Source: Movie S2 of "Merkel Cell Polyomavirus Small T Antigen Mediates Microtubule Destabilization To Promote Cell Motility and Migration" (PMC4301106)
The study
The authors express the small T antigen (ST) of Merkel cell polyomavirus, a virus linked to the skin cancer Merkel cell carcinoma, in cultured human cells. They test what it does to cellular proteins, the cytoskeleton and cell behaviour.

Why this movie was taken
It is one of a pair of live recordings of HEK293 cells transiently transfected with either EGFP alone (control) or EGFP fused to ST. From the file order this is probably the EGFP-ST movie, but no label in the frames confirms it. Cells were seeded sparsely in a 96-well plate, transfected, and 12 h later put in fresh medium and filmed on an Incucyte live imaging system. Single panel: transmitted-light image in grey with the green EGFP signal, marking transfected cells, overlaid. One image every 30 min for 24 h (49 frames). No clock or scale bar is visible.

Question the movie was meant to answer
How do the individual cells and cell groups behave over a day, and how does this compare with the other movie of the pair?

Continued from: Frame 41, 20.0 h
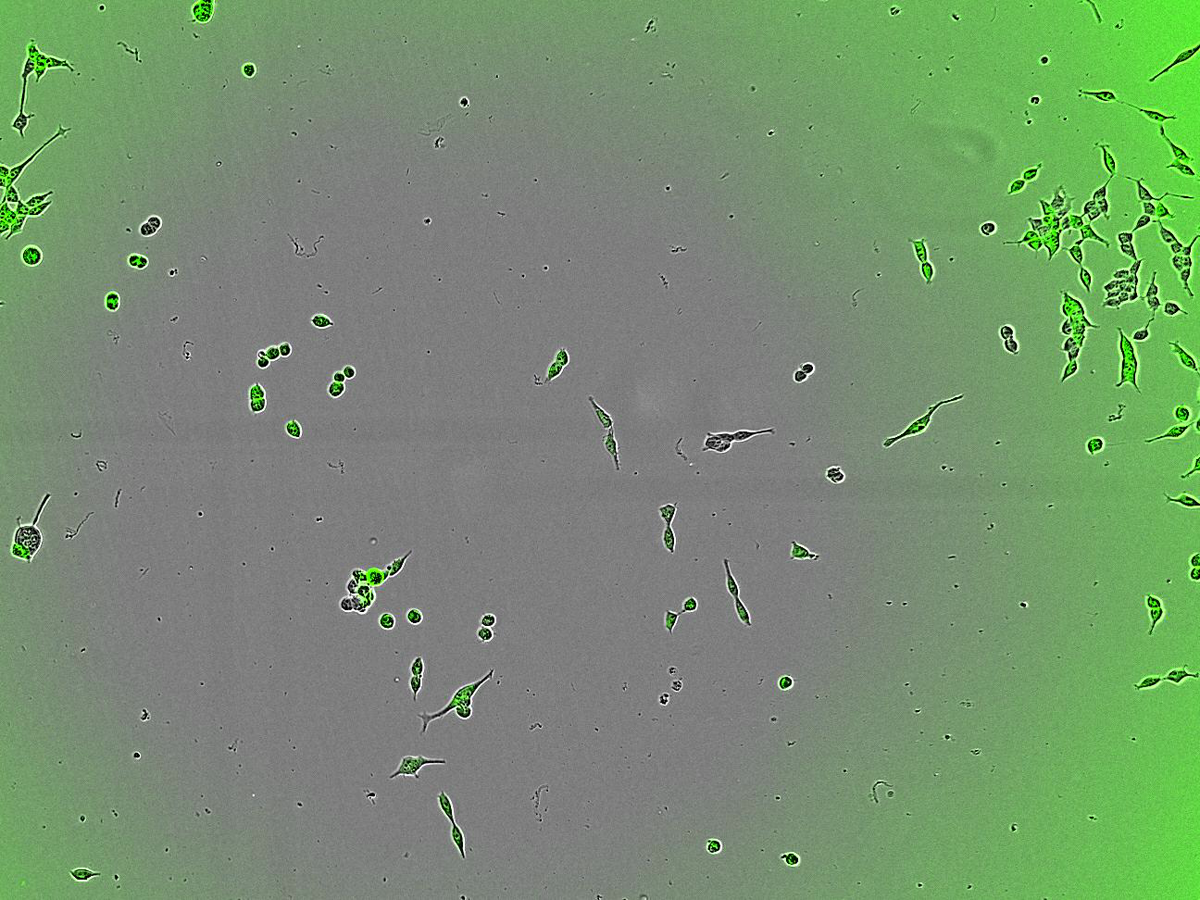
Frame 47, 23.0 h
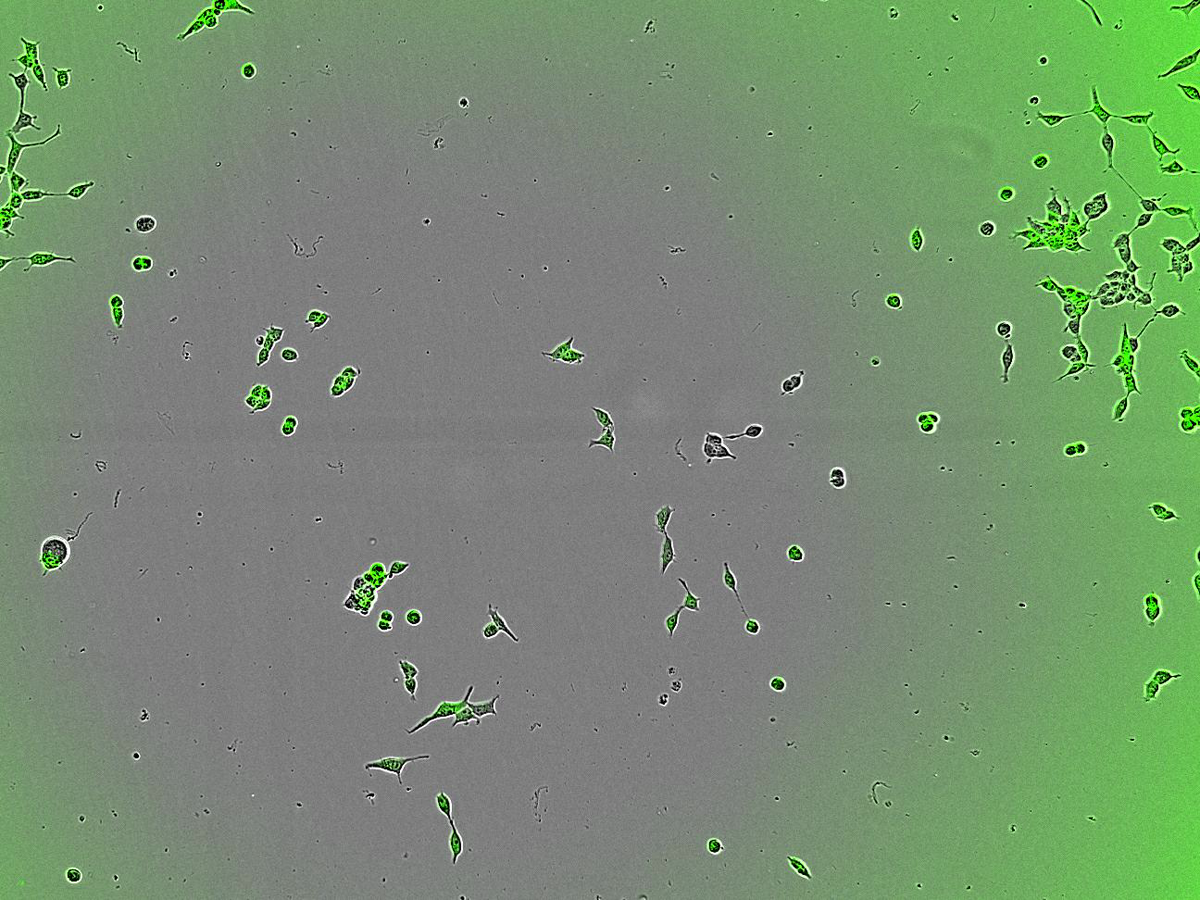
The cells still move between polarised migration, contact and rounding, and front-rear polarity is now lost in some travellers. The giant cell at the left edge draws in its last long process and is a smooth sphere by 23 h, with its EGFP-positive partner pressed against it. Rounding for three hours could be a prolonged mitosis, as an overloaded spindle might cause, or failing adhesion.

An EGFP-positive spindle right of centre, the one whose 8 h doublet became a single body, turns, pulls in its processes and is round by 21 h. It briefly re-spreads, rounds again and shows three lobes at 23 h, suggesting a multipolar division attempt. Another EGFP-positive round cell farther right is a doublet by 23 h, and singles in the small left group and beside the brightest-EGFP cluster double at 21.5-22 h, all probably by division.

Contacts fail at different speeds. EGFP-positive sisters near the upper-right group, joined since 17 h, stretch end to end by 22 h and have parted by 22.5 h. One of the central four is held only by a thin tether by 23 h. The upper-left group strings out into linked spindles. By contrast, a central sister pair stretches near 21 h, draws together by 22 h and stretches again by 23 h, and the brightest-EGFP cluster remains largely intact.

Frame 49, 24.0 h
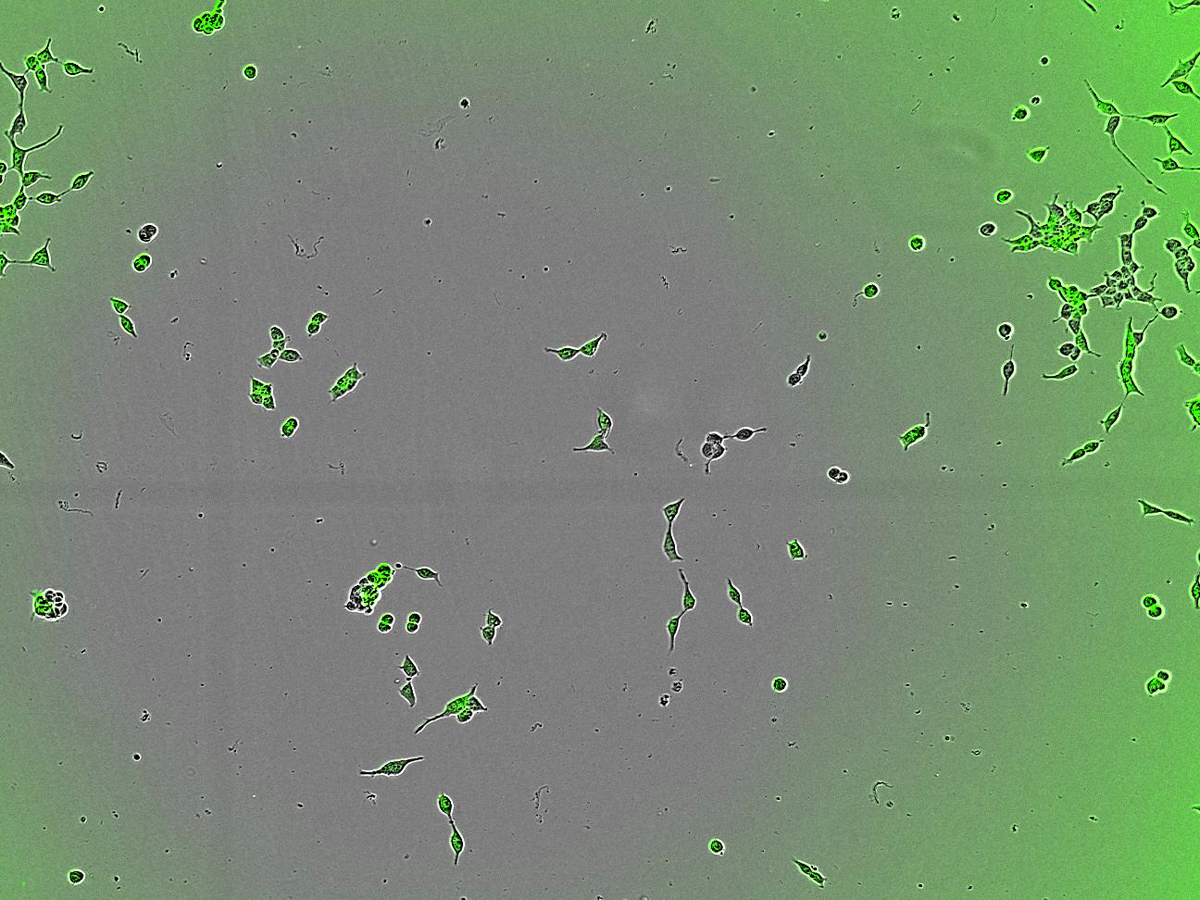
The giant cell ends the recording by breaking up: still a smooth sphere at 23.5 h, it is a cluster of about six smooth round lobes at 24 h, its EGFP-positive partner still attached. A polyploid or multinucleate cell dividing in several directions would look like this, but apoptotic blebbing could too, and there is no later frame. The three-lobed EGFP-positive cell instead rejoins into one elongated body, so it did not complete division.

Elsewhere the cells still cycle between spreading, contact and release. The small left group's clumps re-spread into angular, mostly cohesive clusters, and the group at the top edge contracts into a clump, so neighbouring groups are not synchronised. An EGFP-positive doublet below the upper-right chain spreads and meets the chain's lowest cell at 23.5 h, then is separate by 24 h. A long process bridging the upper-right network loses its far contact. The brightest-EGFP cluster pays out a cell on a thin tether, while the stretched sister pair near the centre draws back together, as contractile tension in a tether could do. A single near that cluster becomes a doublet by 24 h, probably by division.

The paired recording ends with broad cohesive sheets, so the scattered state here is not simply what sparse HEK293 cells do.

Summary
HEK293 cells hold together through cadherin junctions and move by pushing out actin protrusions, gripping the substrate and contracting. Which process dominates decides whether an island stays intact. Here the cells began in compact islands with scattered, mostly round singles (0 h). They began spreading within 30 min, and over 1-3 h the smaller islands opened and released cells. The largest island pulled itself into chains by about 4.5 h and into many smaller units by 6 h.

From about 8 h the cells cycled between spindle and round shapes. Chance contacts often broke within an hour or so, whereas many sister cells stayed joined for 7-15 h. Divisions continued throughout, and several looked abnormal: doublets or three-lobed cells became one body again, and a giant cell broke into many lobes at 24 h. Scattering was reversible. The left group opened from 9 h, stood as round singles around 17 h and re-clumped by 20 h, while the upper-right cells formed denser clusters after 14 h. At 24 h singles, linked pairs, networks and clusters coexisted.

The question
The movie and its pair answer the question clearly for behaviour. Here islands scatter (0-6 h), and separate objects, cells or groups, rise from about 20 to 55. In the paired recording, probably EGFP alone, islands keep together, grow and flatten into sheets, and separate objects stay near 30. Thick islands hold 13% of cell area here at 6 h and 30% at 24 h, against 56% and 78% in the pair. Small isolated objects also move more here: 33% shift over half a cell diameter per 30 min in the first 6 h, against 13%, but this falls to 15% in the last 6 h, close to the pair's 12%.

This fits other work, where EGFP-ST HEK293 cells dissociate and EGFP cells stay clustered, with surface ADAM10 required [PMC6143273], and where ST destabilises microtubules through PP4 [PMC7019765]. The movies do not show the mechanism. The limits are one well each, identity inferred from file order, and some cells without visible EGFP that also separate.

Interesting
1. Visible EGFP does not predict scattering cell by cell. The brightest-EGFP cluster, which mixes bright and dim cells, loses only a few members in 24 h. Four central cells with no visible EGFP stay together until about 18 h, yet another EGFP-lacking cell divides and its daughters part by 3 h. ST below the display threshold, or secreted or shed factors, could act on neighbours. Test: per-cell ST staining against motility, with a viability dye.

2. Sisters stay together longer than strangers. Pairs born near the centre at 10.5, 11 and 17-17.5 h, and below the brightest cluster at 9 h, end as spindles joined end to end, some by thin tethers. Delayed abscission or an inherited junction could hold them. The lineage is clear in several pairs; the link is a guess. Test: midbody, tubulin and cadherin markers.

3. Division often looks abnormal. One EGFP-positive cell is a doublet at 8 h, one body by 9 h and three-lobed at 23 h; another pair of sisters becomes one body with two nucleus-like spots by 12 h. A giant cell without visible EGFP migrates with a smaller partner, rounds for hours and becomes about six lobes at 24 h. In other work ST causes extra centrosomes, aneuploidy and aberrant mitosis [PMC7019765], but tight apposition, blebbing or pre-existing polyploidy could explain these cells. Test: DNA and membrane markers, with division outcomes scored in both wells.

